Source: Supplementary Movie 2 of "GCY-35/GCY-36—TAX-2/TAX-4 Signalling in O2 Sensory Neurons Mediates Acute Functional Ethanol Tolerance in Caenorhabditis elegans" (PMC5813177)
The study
The authors film young adult worms crawling on agar with or without 500 mM ethanol, compare wild type with mutants in the neuropeptide receptor gene npr-1 and in genes acting in oxygen-sensing neurons, and use calcium imaging and chemogenetic silencing to test what these neurons do in the response to ethanol.

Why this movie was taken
It is the no-ethanol control for the wild-type strain N2 (first frame labelled "N2 Untreated"); ethanol-treated speed is divided by untreated speed. Worms were kept off food for 30 min, then moved (nominally 10 per test) to an agar plate without bacteria, inside a filter-paper ring (inner diameter 1.5 cm) soaked in copper sulphate to confine them. Single greyscale stereomicroscope view, no fluorescent marker. The ring looks oval here, so the picture may be stretched. Recorded at 1 frame per second for 2 min, played 10 times faster. Recordings were made at 10 and 30 min; which one this is is not stated. No clock or scale bar is visible in the first and last frames.

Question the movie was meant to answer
How do wild-type worms move on a food-free plate without ethanol, and does their movement change over the recording?

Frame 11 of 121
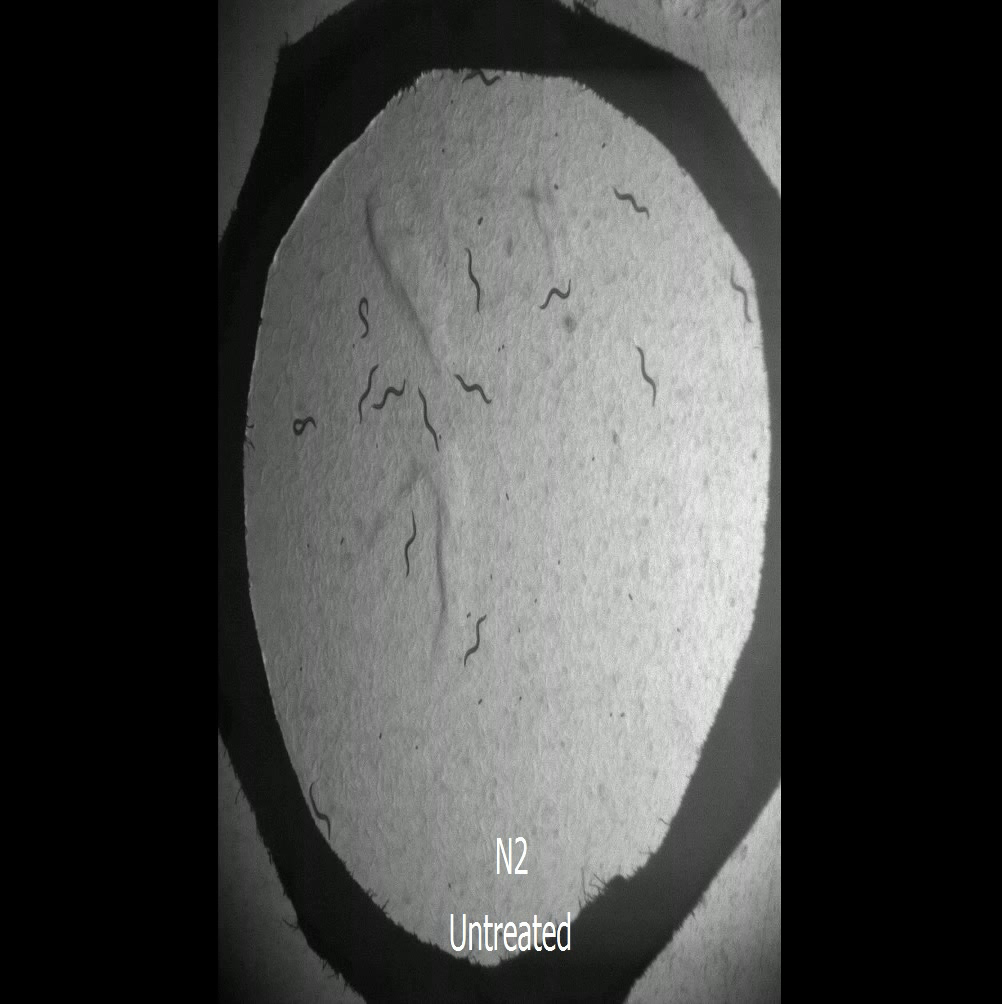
Each adult *C. elegans* crawls on its side, driven by dorsal and ventral body-wall muscles that contract alternately. Cholinergic motor neurons excite one side while GABAergic neurons relax the other, and the bend travels along the body, pushing against the agar to produce thrust. From other work, command interneurons select forward or backward crawling, and worms recently removed from food first search locally with frequent reversals and deep omega turns, then shift toward longer runs. Oxygen-sensing neurons and NPR-1 signalling can modulate this arousal; N2 carries a high-activity NPR-1 variant. Here, without ethanol, the intact circuit sets the baseline speed against which ethanol's effect will be measured.

The worms appear to be in a crawling posture: most of the roughly 15 visible animals, more than the nominal 10, hold smooth S-shaped waves, with no sign of general limpness or rigid contraction. Two animals on one side of the arena are bent into a hook and a near-closed loop, probably reorientation turns, though one still cannot show this. They are scattered mainly as individuals, as expected for N2 off food, and three lie beside the copper barrier, which worms normally avoid. Speed and direction cannot yet be judged.

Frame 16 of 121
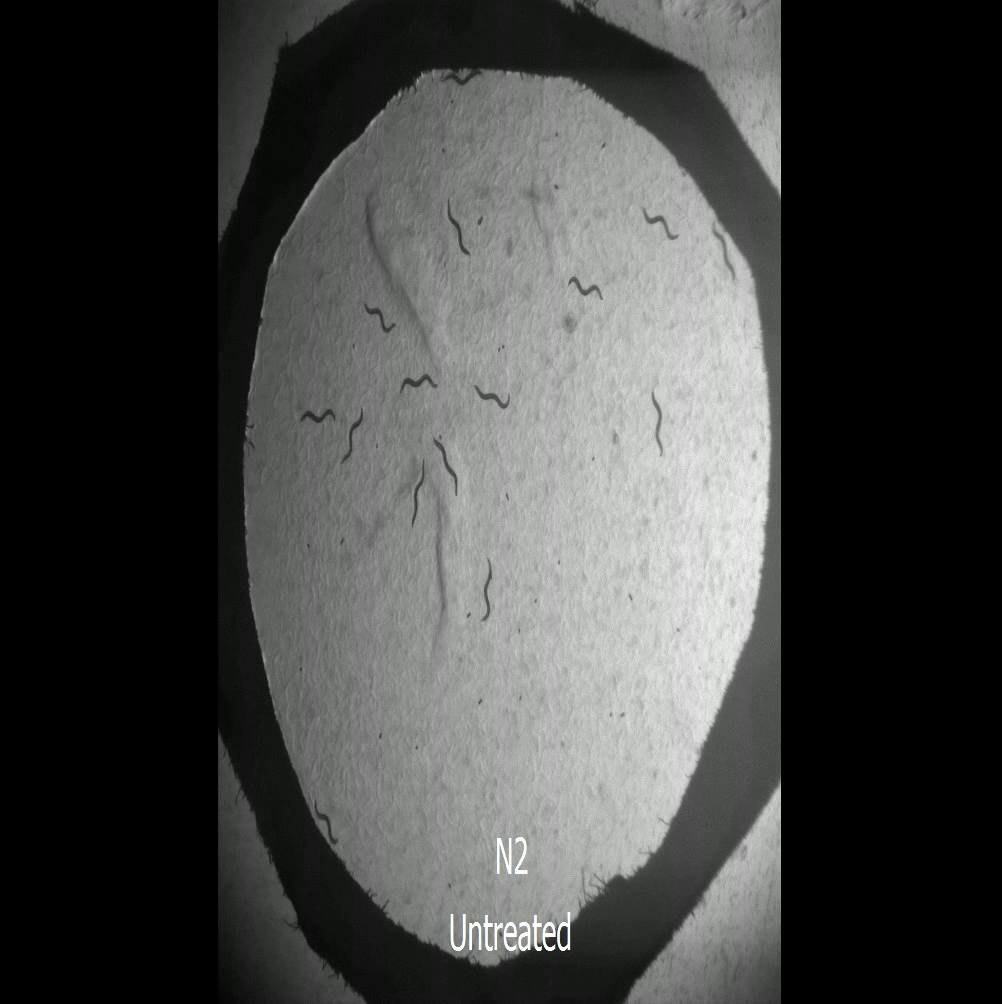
Undisturbed N2 motor circuits are driving sustained crawling. Most of the 15 worms advance smoothly along their own axis, covering about 0.8 mm, most of a body length. The opening frame is held for one step, so this takes about four seconds; if the ring is 1.5 cm across and stretched only in the picture, they run at roughly 0.2 mm/s, though one near the centre is slower. Thrust therefore comes from waves passing along the body, with little visible sideways slipping.

The hooked and looped worms support the earlier reading of reorientation turns. Each uncurls within about four seconds and resumes a normal wave; the hooked one clearly leaves on a new heading. In other work, head and neck motor neurons such as SMD and RIV drive ventral bends of this kind, often after a reversal (PMC3614513), but none is seen before these. A third worm steers through a shallower curve without coiling.

Two worms crawl along the copper barrier, while another there advances little and backs up slightly at the end, perhaps from copper avoidance.

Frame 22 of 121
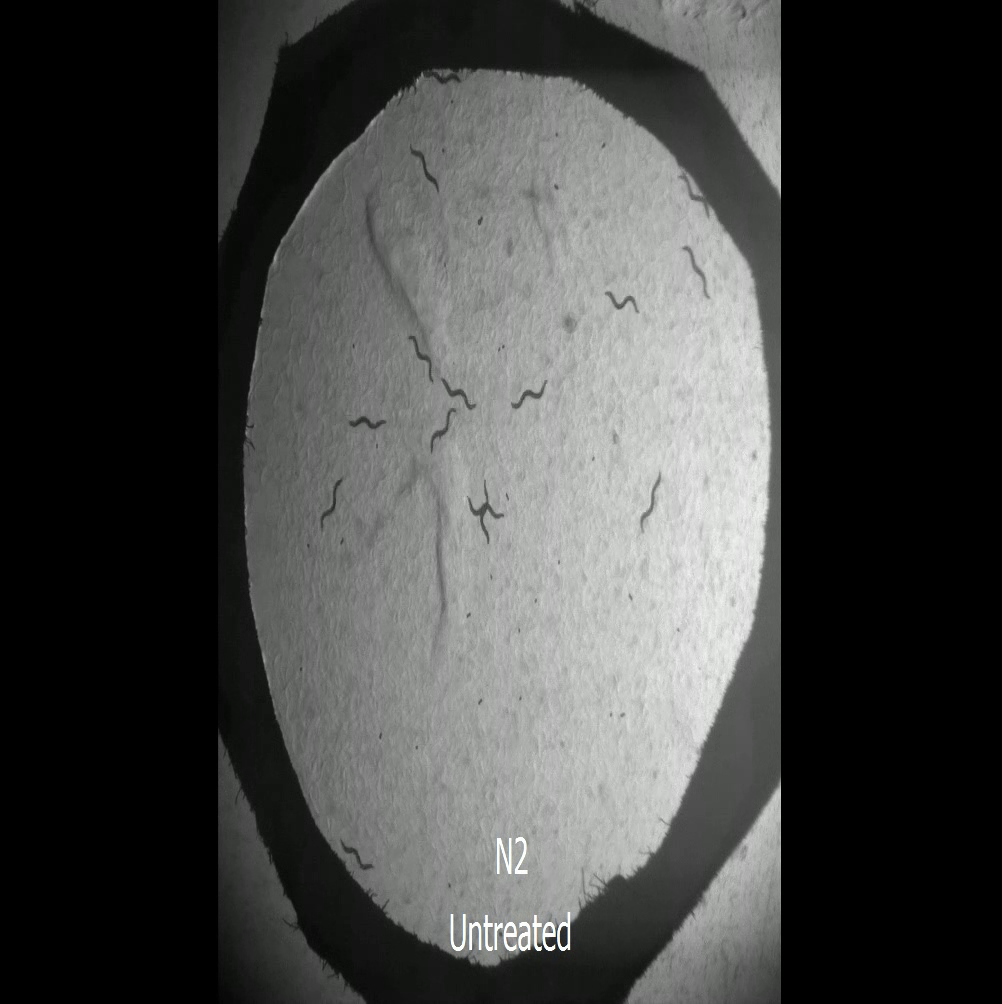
The motor circuit keeps nearly every worm in a forward run: about 13 of the 15 cover one body length or a little more, roughly 0.2 mm/s by the ring scale. All worms freeze together twice and then jump a double step, so single frames are missing but elapsed time is kept. No omega turn or clear reversal appears, so command neurons are probably holding the forward state. Steering is mild: a worm near the centre bends its front end and continues on a new heading, as expected from a bias in head and neck bending.

Two worms on opposing courses meet and cross. Nose touch can trigger reversal, mainly through ASH with smaller parts for FLP and OLQ, in other work (PMC2729924), but neither backs away here; the contact may have been too gentle or brief. They show no sign yet of clumping.

The worm that had backed slightly at the lower rim now runs forward along the copper at about 0.17 mm/s, and another follows the side rim at full speed. The worm at the upper rim creeps at only about half the others' pace. Copper is therefore not simply repelling them.

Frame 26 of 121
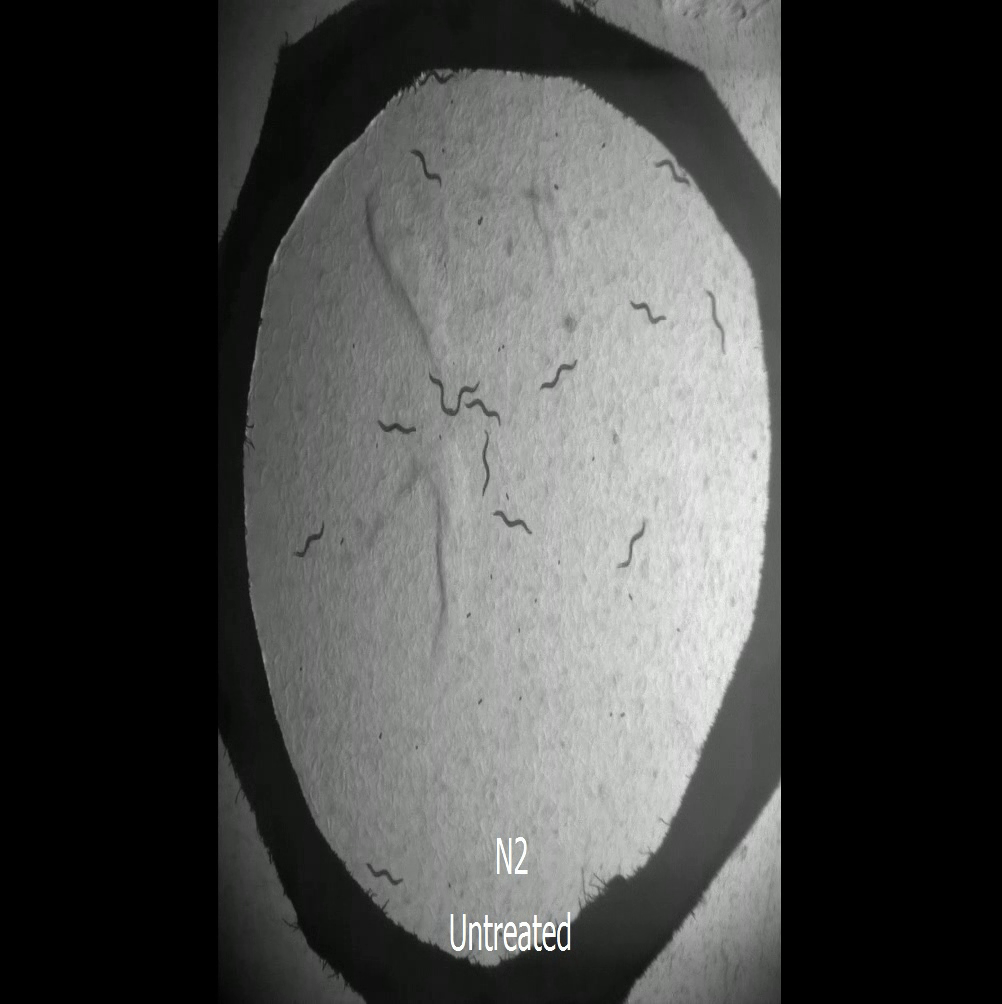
Contact between worms is not overriding the forward-crawling circuit. The crossing pair separates, each continuing along its own course. Nearby, one worm's front end meets another's flank, slides across it toward the tail and passes clear, while a third arrives behind and touches the second. None visibly backs away or lingers. In other work, nose touch (ASH, FLP, OLQ) can drive backward command neurons such as AVA, so these brushes were probably too weak. The lack of clumping fits N2's high-activity NPR-1, but is weak evidence, since aggregation is mainly seen on food.

One isolated worm near the upper rim shifts almost half a body length along its axis, then returns to nearly its starting place. This is the clearest directional switch so far, presumably between backward and forward command states; which leg was backward is unclear without identifying its head.

Most others hold about 0.2 mm/s, unchanged, with one repeated frame. The slow worm at the copper edge barely advances.

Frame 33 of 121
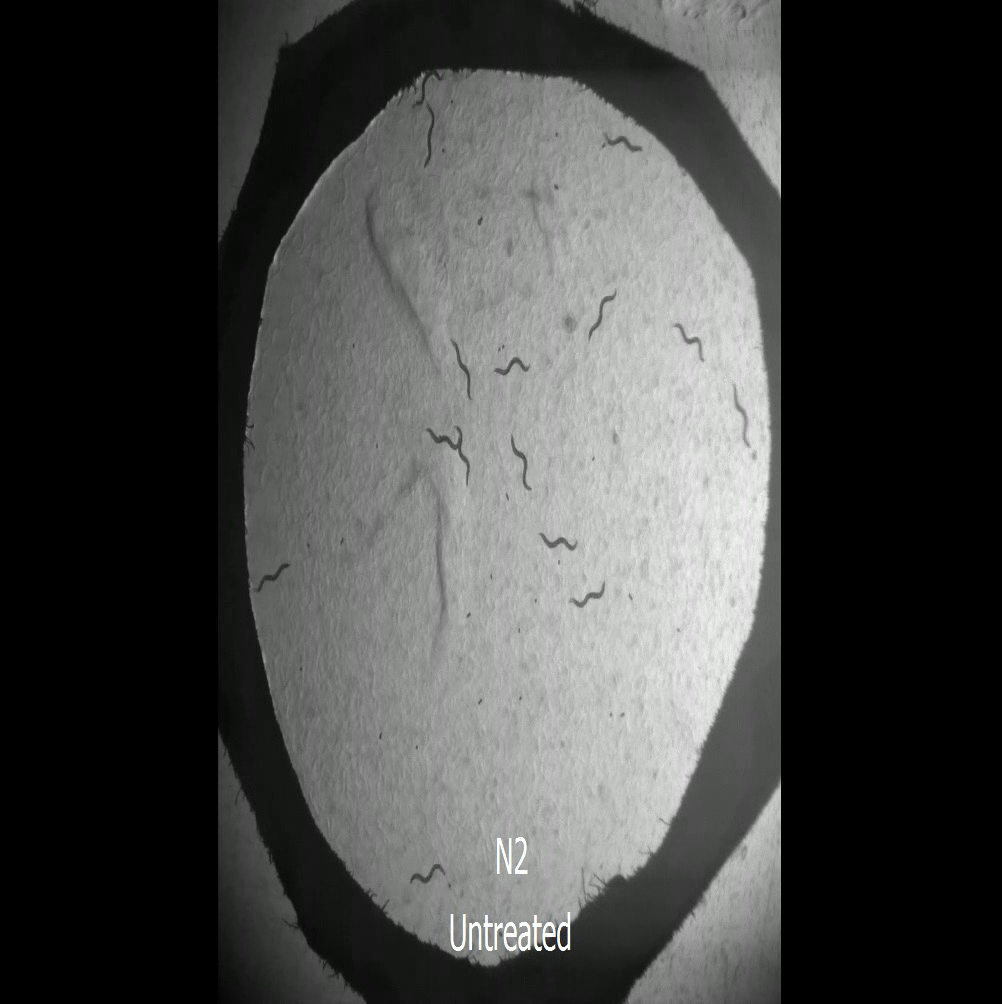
Forward drive survives a run of close encounters in the middle of the group. One worm crawls past the rear of a neighbour, then past the rear of a second, without pausing, and the cluster disperses. Elsewhere a worm's front end reaches another's rear as the interval ends, so its response is still to come. This supports the earlier view that light contact rarely engages the backward command circuit.

Steering is mostly gradual. Several worms curve onto new headings while their waves continue, probably through biased head and neck bending rather than a switch to reversal. The exception is the isolated worm near the upper rim, which slips back slightly, hooks one end, then crawls toward the copper. This looks like a brief reversal and shallow turn, though its head remains uncertain. The slow rim worm now bends one end inward.

Another worm reaches the copper edge, where ASH and other chemosensory neurons could trigger avoidance; none is visible yet. Most runners still make about 0.2 mm/s, so baseline speed shows no decline.

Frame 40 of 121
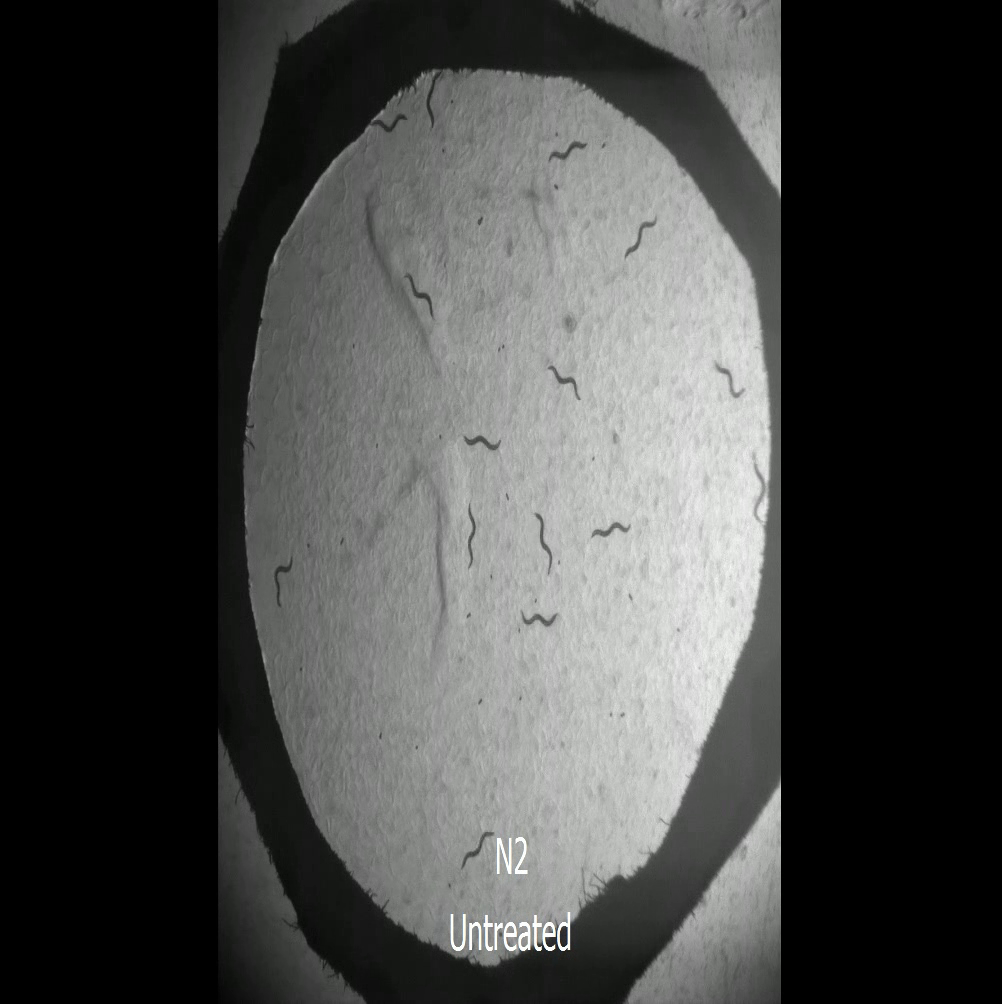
The copper barrier now draws a visible change of direction. The worm nose-on to the rim, on the side away from the other runners, presses toward the edge, slips back about half a body length within two seconds, then bends its front end and sets off along the rim instead. This brief reversal and turn fits copper avoidance: in other work ASH, with ADL and ASE, senses Cu²⁺ and engages backward command neurons such as AVA. Touching the paper fibres could act similarly. At the upper rim, one bent worm straightens and leaves along the edge, while another heads into the edge and slows without visibly turning back.

The worm that met a neighbour's rear keeps crawling forward, perhaps briefly slower, as the neighbour pulls away, so light contact again fails to trigger reversal. The isolated worm that had switched direction now reaches the upper rim and stays nose-on to it.

Away from the rim, most worms still make about 0.2 mm/s, despite one repeated frame, so baseline drive holds.

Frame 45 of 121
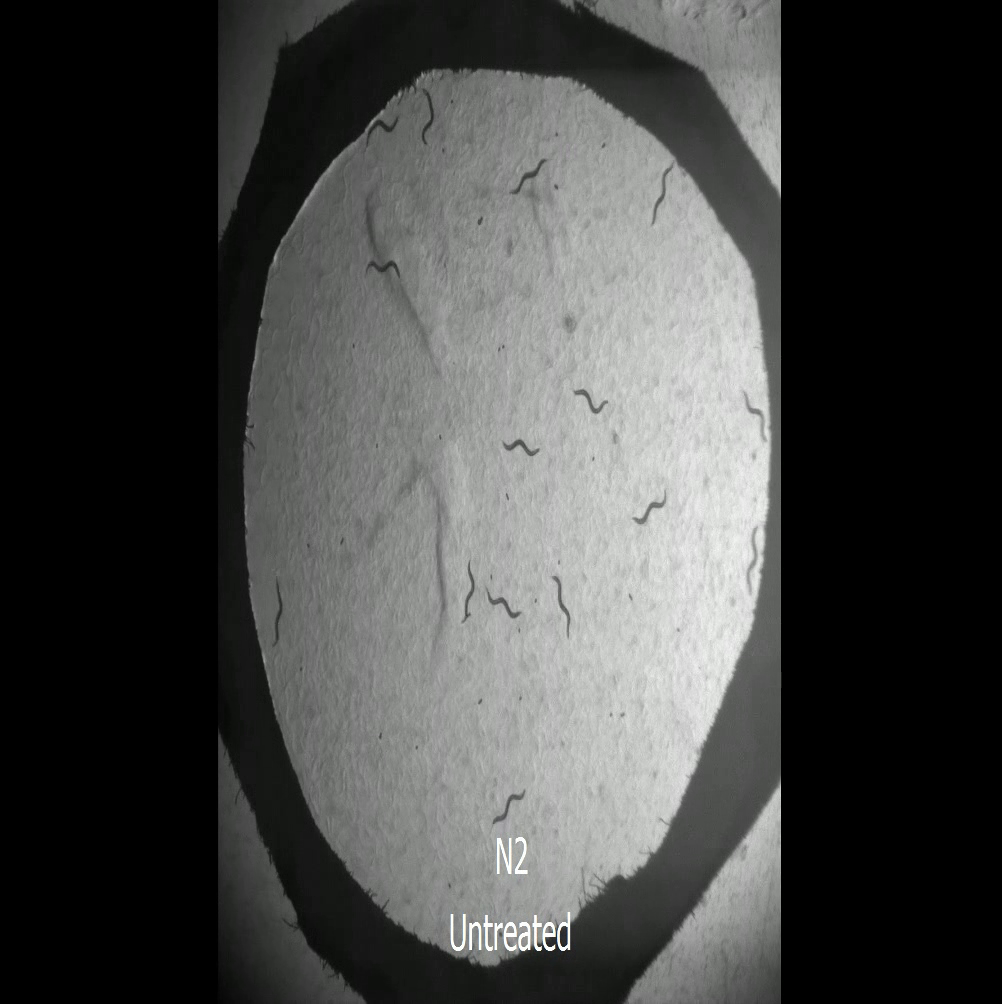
Copper avoidance is probably driving a second reversal. The worm at the upper rim that had only slowed holds nose-on to the barrier for a few seconds, then slides back along its axis by about a third of a body length. Its neighbour flexes at the edge but hardly advances. ASH could be switching AVA-led backward drive on here, although touch from the fibres remains possible. The response is graded: a worm arriving at the rim on the crowded side steers alongside it without visibly backing, and two others keep crawling along the edge, including the one that reversed earlier, its hooked body now straightened.

Away from copper, runners hold about 0.2 mm/s despite one repeated frame, so the forward motor rhythm shows no decline. One curves onto a new heading without stopping, presumably by biased head bending. Near the centre, a worm closes on another's flank, but contact is not yet clear. Waves look deeper in worms crawling across the narrow axis, probably from picture stretch rather than different muscle drive.

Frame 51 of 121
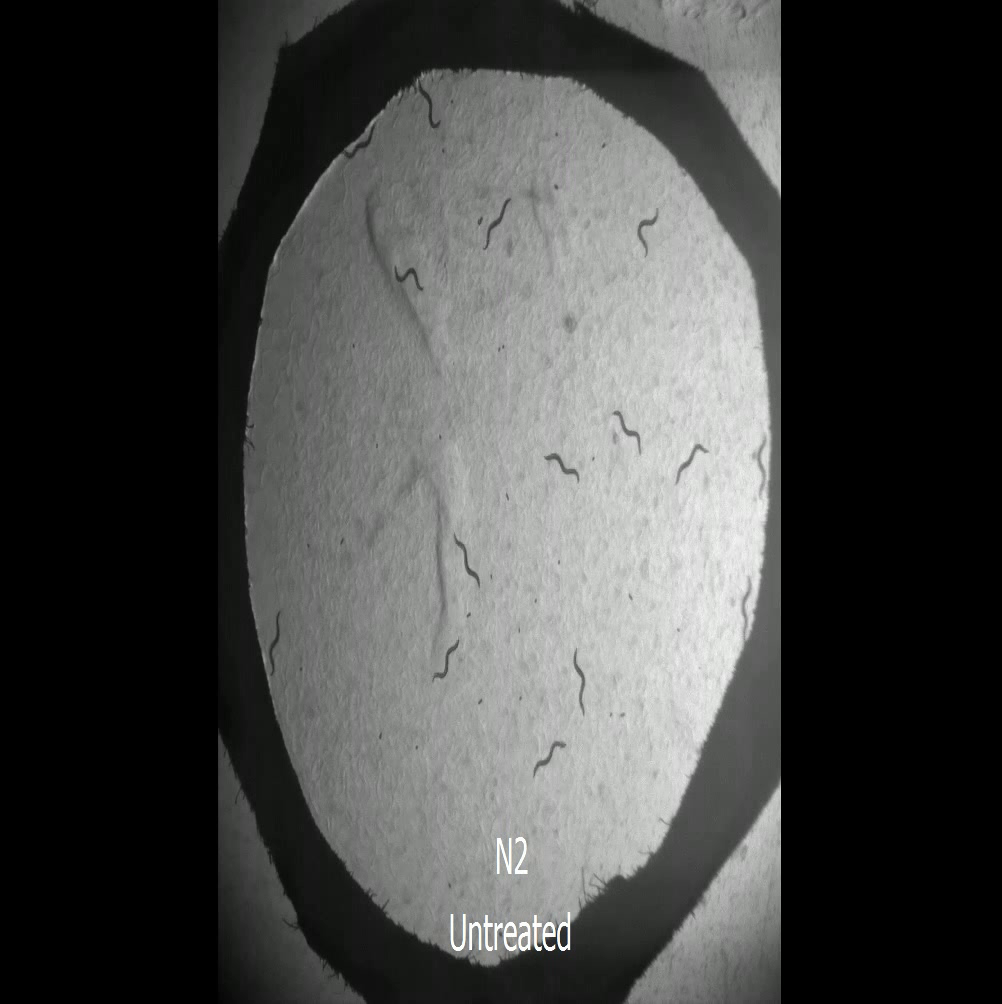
The forward circuit still drives most worms at about 0.2 mm/s, while copper and perhaps spontaneous state switches interrupt a few. A worm with one end against the barrier, apart from the pair at the upper rim, shifts little for about three seconds, then moves back into the arena, probably tail first, and bends deeply. That sequence suggests reversal followed by reorientation, again consistent with ASH recruiting AVA. An inner worm reverses more plainly: it runs forward for about two seconds, then slides back along its own path by most of a body length in four seconds, and the end that had been leading lifts into a bend. It is away from copper and touches no neighbour, so an internally generated switch from forward to AVA-led backward drive is likelier.

The approaching pair now makes contact: one worm's front end meets the other's flank near the rear, then curves alongside and past it. Neither retreats, so contact probably adjusts head steering, perhaps through nose mechanosensors such as OLQ and IL1, without engaging full reversal.

At the upper rim, one worm follows the edge while its neighbour flexes almost in place. Other rim followers advance more slowly than open-field runners.

